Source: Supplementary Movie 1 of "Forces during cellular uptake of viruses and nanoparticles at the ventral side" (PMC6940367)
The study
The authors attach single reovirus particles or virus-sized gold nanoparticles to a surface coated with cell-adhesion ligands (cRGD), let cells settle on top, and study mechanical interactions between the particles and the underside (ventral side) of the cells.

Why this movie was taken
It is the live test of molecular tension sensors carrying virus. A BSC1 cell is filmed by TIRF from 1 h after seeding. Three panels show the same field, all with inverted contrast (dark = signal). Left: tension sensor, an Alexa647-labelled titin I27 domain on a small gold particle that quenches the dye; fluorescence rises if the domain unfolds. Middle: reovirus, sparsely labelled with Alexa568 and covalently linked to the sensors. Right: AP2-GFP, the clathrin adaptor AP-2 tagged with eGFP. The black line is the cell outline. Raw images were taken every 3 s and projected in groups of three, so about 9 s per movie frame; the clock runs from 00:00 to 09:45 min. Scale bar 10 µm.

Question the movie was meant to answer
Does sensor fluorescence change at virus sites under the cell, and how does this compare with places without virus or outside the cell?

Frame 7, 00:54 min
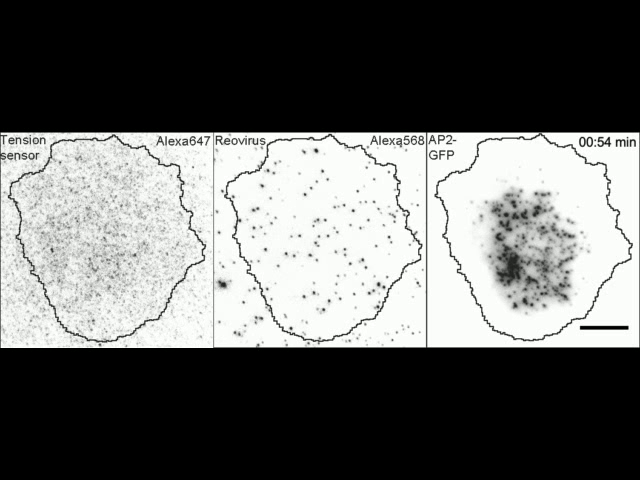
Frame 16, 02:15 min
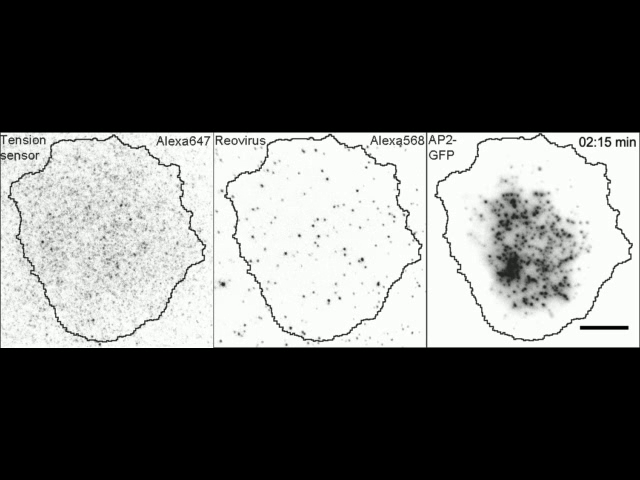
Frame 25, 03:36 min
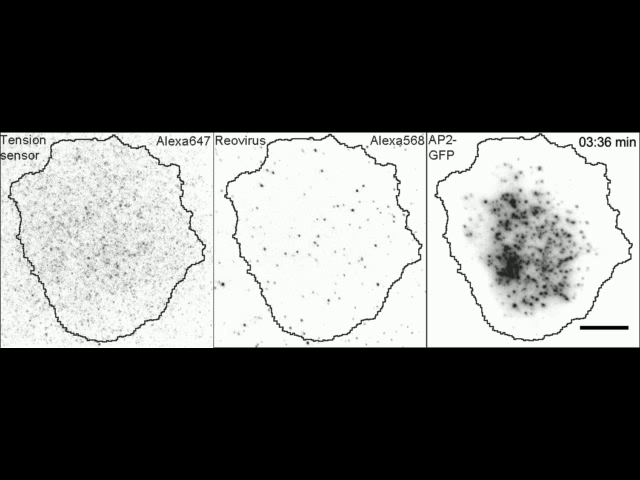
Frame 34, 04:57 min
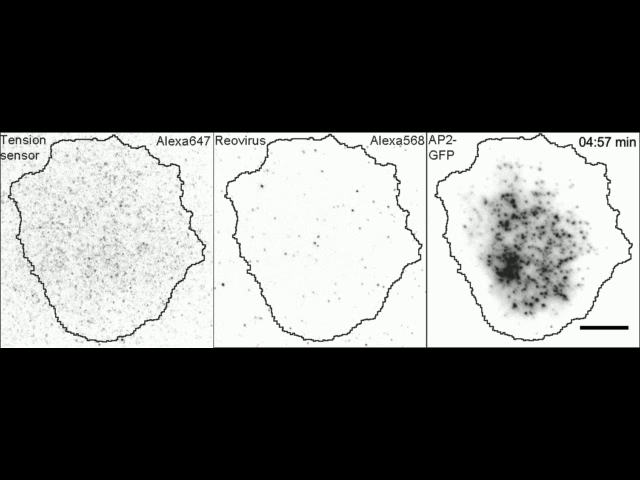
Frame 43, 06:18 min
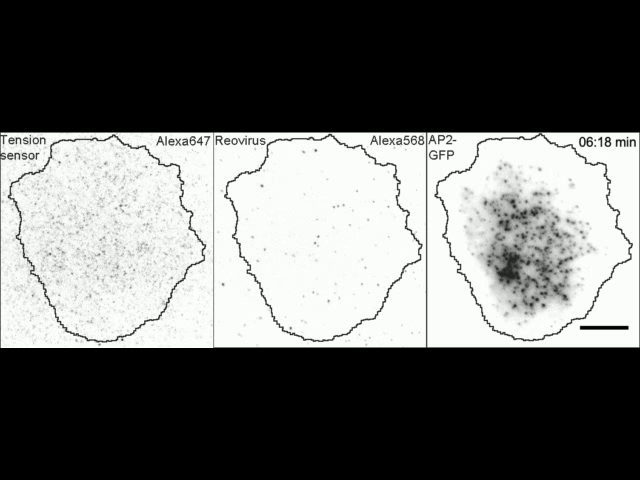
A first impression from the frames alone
A single AP-2 hotspot condenses, then loosens from its upper part, while nearby arrays keep their shape. The frames show puncta merging into one almost solid mass by about 02:00 to 02:15. It lasts several minutes, then opens into a mesh, upper part first (about 06:18) and compact lower part later. Plaques are reported as essentially absent from BSC1 cells (established, cited in the notes), so a long-lived dense assembly is unusual for this cell type. Inference: adhesion to cRGD may stall coats locally, or the cell may keep a crowded nucleation zone. The uneven order of loosening fits local turnover better than uniform GFP bleaching, though bleaching or saturated display contrast may add to it.

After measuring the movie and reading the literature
AP-2 cluster's condensing and loosening is mostly display saturation
In one filmed cell, a crowded patch of the endocytic adaptor AP-2 seems to fuse and then fall apart, but most of that is the whole AP-2 patch brightening and dimming through a saturated display: the crowded zone was dense from the first frame and still dense at the last.

This rests on one cluster in one BSC1 cell on cRGD, without unsaturated data; neither of the two other movies opened carries AP-2, so repetition cannot be tested.

The crowded AP-2 zone is real: 1.5-1.6 times darker than the rest of the patch in 14 of 14 sampled frames. The question is whether it condenses and then loosens.

At a fixed grey level it appears to: connected area above 200 climbs from 26 px to 375 px at frame 20 and returns to 29 px. But the rest of the patch brightens by about 40% in the first two minutes and later fades by about 22%, and the cluster follows: 0.72, 1.0, 0.80 of peak against 0.71, 1.0, 0.78. The panel tops out near 220, and about a fifth of cluster pixels lie near that ceiling mid-film. With a threshold that follows overall brightness, the mass is already 530 px in frame 1 and still 612 px in frame 66. Scaling and clipping frame 1 predicts more near-ceiling pixels at frame 16 than are seen.

Some results go the other way. Relative to AP-2 elsewhere, the core fills from 0.70 to 0.80 early and ends at 0.76, and its upper part falls from 0.79 to 0.71 while the lower part holds. The never-clipped rim gains slightly, and the last-frame template under-predicts the middle. A modest real early filling is therefore possible. The upper-first loosening is not distinctive: its size is exceeded by 153 of 210 pairs of tiles elsewhere in the patch. I call the observation partly confirmed.

Stalling on cRGD confined to the cluster would predict greater persistence there. The test came out against it, though crowding weakens it: 3 of 14 cluster spots stay above threshold throughout, against 34 of 76 elsewhere, and fine structure is no more stable. Integrins and other substrates are untested.

A wider reading, that AP-2 sites across the patch are unusually long-lived for BSC1 cells, where pits take 35-65 s and plaques are essentially absent, is weak: 19 of 76 spots fade below half and return, and 90 of 400 random points pass the same persistence test. Plaques anchored by integrin alphavbeta5 are known in HeLa cells.

The source paper uses AP-2 to outline cells and says in review that it did not preferentially colocalise with viruses showing force. None of its six main figures or Supplementary Figs 1-2 shows AP-2. The striking change is mainly a display effect, and nothing new is established.

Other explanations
1. True condensation then dissolution of one hotspot: needs a relative area that rises and falls; it rises modestly and is mostly kept, and upper-first loss is within tile scatter. About 10%. Raw data needed. 2. Coats stalled on cRGD only in the cluster: needs longer persistence there; came out against it: 3 of 14 cluster spots stay above threshold in all 66 frames against 34 of 76 elsewhere, though crowding weakens spot detection. About 3%; no integrin label, no other substrate. 3. Crowded zone of short-lived pits reforming at the same sites: compatible with the main explanation; 4 of 14 cluster spots and 19 of 76 others fall below half and recover above 80%; not resolvable. 4. Closer membrane contact or AP-2 just above the membrane raising local TIRF signal: not excluded. 5. Drift or splice: no sign, drift under 0.3 px, small steps every 12 frames only.

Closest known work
Nearest, passages opened: PMC2731173, sigma2-EGFP and clathrin in BSC1 and other lines; pits take 35-65 s, plaques essentially absent from BSC1, hotspots primarily at the adherent surface of Swiss 3T3 and astrocytes. Same: label and cell line. Differs: glass, about 10 h after plating, against cRGD about 1 h. PMC6148028 (passages opened): alphavbeta5 anchoring makes long-lived plaques in HeLa, dissolved by Cilengitide; differs in cell and substrate. PMC5856840 (passages opened): BSC-1 cells lack plaques; osmotic swelling stalls clathrin events. PMC8041799 (terms only): nothing on AP-2 hotspots found. PMC5511353, PMC10225744, PMC4846324: search abstracts only. Fratini 2018 (cited in the source) did not come up in my search and was not read. What is left as new: nothing established.

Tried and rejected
Gain prediction from one template: first-frame and last-frame templates leave opposite residuals, so it cannot size a small real change. Never-clipped pixels cover mainly the cluster rim. Overlapping tiles were replaced by 21 separate tiles outside the cluster. Spot tracking in the cluster rests on 13-14 spots. Sensor and virus panels as turnover controls only show the correlation can fall (0.40 and 0.47 by 9 min), since they bleach.

